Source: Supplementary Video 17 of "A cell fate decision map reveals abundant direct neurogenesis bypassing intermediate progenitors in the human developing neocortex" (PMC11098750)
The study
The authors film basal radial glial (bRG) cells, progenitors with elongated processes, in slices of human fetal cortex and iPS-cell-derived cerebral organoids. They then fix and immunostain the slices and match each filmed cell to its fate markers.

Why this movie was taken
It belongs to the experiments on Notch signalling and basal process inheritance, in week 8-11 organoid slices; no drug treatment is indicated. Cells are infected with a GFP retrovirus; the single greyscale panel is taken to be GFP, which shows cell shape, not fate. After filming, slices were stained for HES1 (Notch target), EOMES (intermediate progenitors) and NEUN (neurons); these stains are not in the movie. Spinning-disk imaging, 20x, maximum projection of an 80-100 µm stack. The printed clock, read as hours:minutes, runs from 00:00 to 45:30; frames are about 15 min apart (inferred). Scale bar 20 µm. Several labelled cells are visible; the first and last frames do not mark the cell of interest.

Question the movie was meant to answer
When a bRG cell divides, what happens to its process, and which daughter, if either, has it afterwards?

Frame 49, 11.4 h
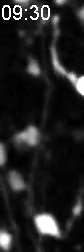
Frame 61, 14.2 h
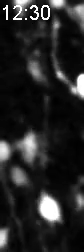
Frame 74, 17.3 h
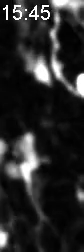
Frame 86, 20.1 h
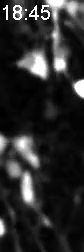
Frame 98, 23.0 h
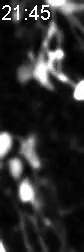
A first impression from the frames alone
The lower daughter reverses most of the mitotic jump and returns toward the parent's starting position. The parent rises about 60 µm before dividing. At 13:45 the lower daughter lies roughly 50 µm above the parent's 12:30 position. She then backs past the central pair and by 18:00-20:45 has come back by roughly 35 µm, led by a strong descending process. The sisters go from about 35 µm apart to about 80 µm apart in roughly five hours (sheet estimates). Mitotic somal translocation is usually described as a one-way displacement. Here it seems to be followed by a counter-movement of one sister only. This could place the sisters in different niches, one by forward translocation and one by return along a retained trailing process. Elastic pull from that process, or ordinary migration, could drive it.

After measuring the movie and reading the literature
One daughter backtracks after its parent's pre-division jump
In one filmed division, a human brain stem cell leapt about 65 µm and divided; its upper daughter (later stained as a neuron) stayed ahead, while its lower daughter (later stained as stem-like) moved about 42 µm back in five and a half hours.

First, what is missing or negative: no movie opened besides this one shows a daughter undoing a large jump. Of the two with a large jump, Video 15 keeps both daughters near the landing site, and Video 2 shows about 11 µm of slip before it ends 1.5 h after division. No perturbation of process or motor exists, so the cause is untested.

In this one division the event is real. The parent sat at about y 222 px, leapt about 100 px (65-68 µm) upward, mostly within half an hour, and had split by 13:15. The upper daughter held her place. The lower one's outline extended downward in the first hour, and her soma then slid past a resident group of labelled cells to y 189 by 18:45: 42 µm in 5.5 h, just under two thirds of the leap. The sisters went from 30 to 81 µm apart. She stayed at y 186-201, still 14-24 µm short of the start. Neighbours moved 4 µm or less, so this is not drift.

The weak point is overlap with central cells in frames 65-76, where the centroid is contaminated. Two facts support identity: the central group keeps its area and brightness while a cell-sized object appears beneath, and the authors mark the same lower cell in Fig. 6e. That figure adds fate: the returning cell has HES1 and lacks EOMES and NEUN; her sister is NEUN-positive. The return is visible there but not described in the passages read.

Is it a reversal of the jump, or a daughter walking away? In Video 12 the lower bRG daughter descends although no large jump was filmed, about 23 µm cleanly and perhaps 38 µm in all; the last part coincides with a dim resident object. Video 16 probably shows another descending HES1+ sister, but the two sisters overlap. In Video 11 there is no comparable movement. In Fig. 5e the descending sister is the neuron, so fate does not predict direction.

I therefore favour ordinary migration behind a downward process. Elastic recoil remains possible: a faint fibre already lay below the mitotic cell, she slowed as she neared the start, and the slow start that speaks against recoil lies in the contaminated frames. 'Apical' and 'niche' are inferences.

The reviews and the mTOR study I opened describe the jump but not a one-sided return in the passages read. The primary live-imaging papers most likely to contain it were not read, and one was unavailable. What is left as new is a measurement on one published cell.

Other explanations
1) Elastic recoil along a retained trailing process (about 0.2). For: faint fibre below the mitotic cell in f62-63; movement slows as she nears, and stops short of, the start. Against: soma appears to linger for about an hour (weak, contaminated centroid); Video 15, after a far larger jump, shows no recoil. Untested.
2) Identity exchange with a central cell (about 0.1). For: real overlap f65-76. Against: rough mass balance and the paper's arrowheads, although those come from the same images.
3) Pushing by neighbouring somata (about 0.08): in contact; not excluded, untested.
4) Drift or registration (under 0.02): neighbours move 4 µm or less.
Placement in different niches is untested: no layer markers in this field.

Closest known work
Nearest opened: PMC11098750 (source), which displays this same return in Fig. 6e without describing it. What is left as new is only the measurement: 42 of about 65-68 µm in 5.5 h in one cell.
PMC7467727 (opened, passages): human oRG jump distance and migration over about 16 h before division; no post-division return in passages read.
PMC6710321 (review, opened, passages): MST along the basal fibre, upper cell keeping the process; no return described.
PMC7892903 (review, opened, passages): MST by Rho-ROCK-myosin II; no return described.
PMC5290330 (opened, passages): human neuroepithelial daughters regrow basal processes; different cell.
PMC5931692 (abstract opening only): elastic energy from mother assists daughter nuclear movement in neuroepithelium; analogue for recoil.
PMC4127493 (Ostrem 2014): not in the open collection. Hansen 2010, Betizeau 2013 and Gertz 2014 were not read and may show such migration; this is the main gap.

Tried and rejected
Drift: rejected by neighbours. Phase-correlation drift failed with a software error; landmark cells used instead. Held frames: only 1-10. Saturation: intensities used only as rough mass balance. General recoil after MST: not supported (0 of 2 other large-jump movies, one censored). Video 15 automatic track jumped between cells in clutter and was discarded for frames and ED Fig. 6. Video 16 centroids switch between sisters near f58-64. Video 12 track has a likely merge at f35-36. Old versus new trailing process could not be resolved in projection.

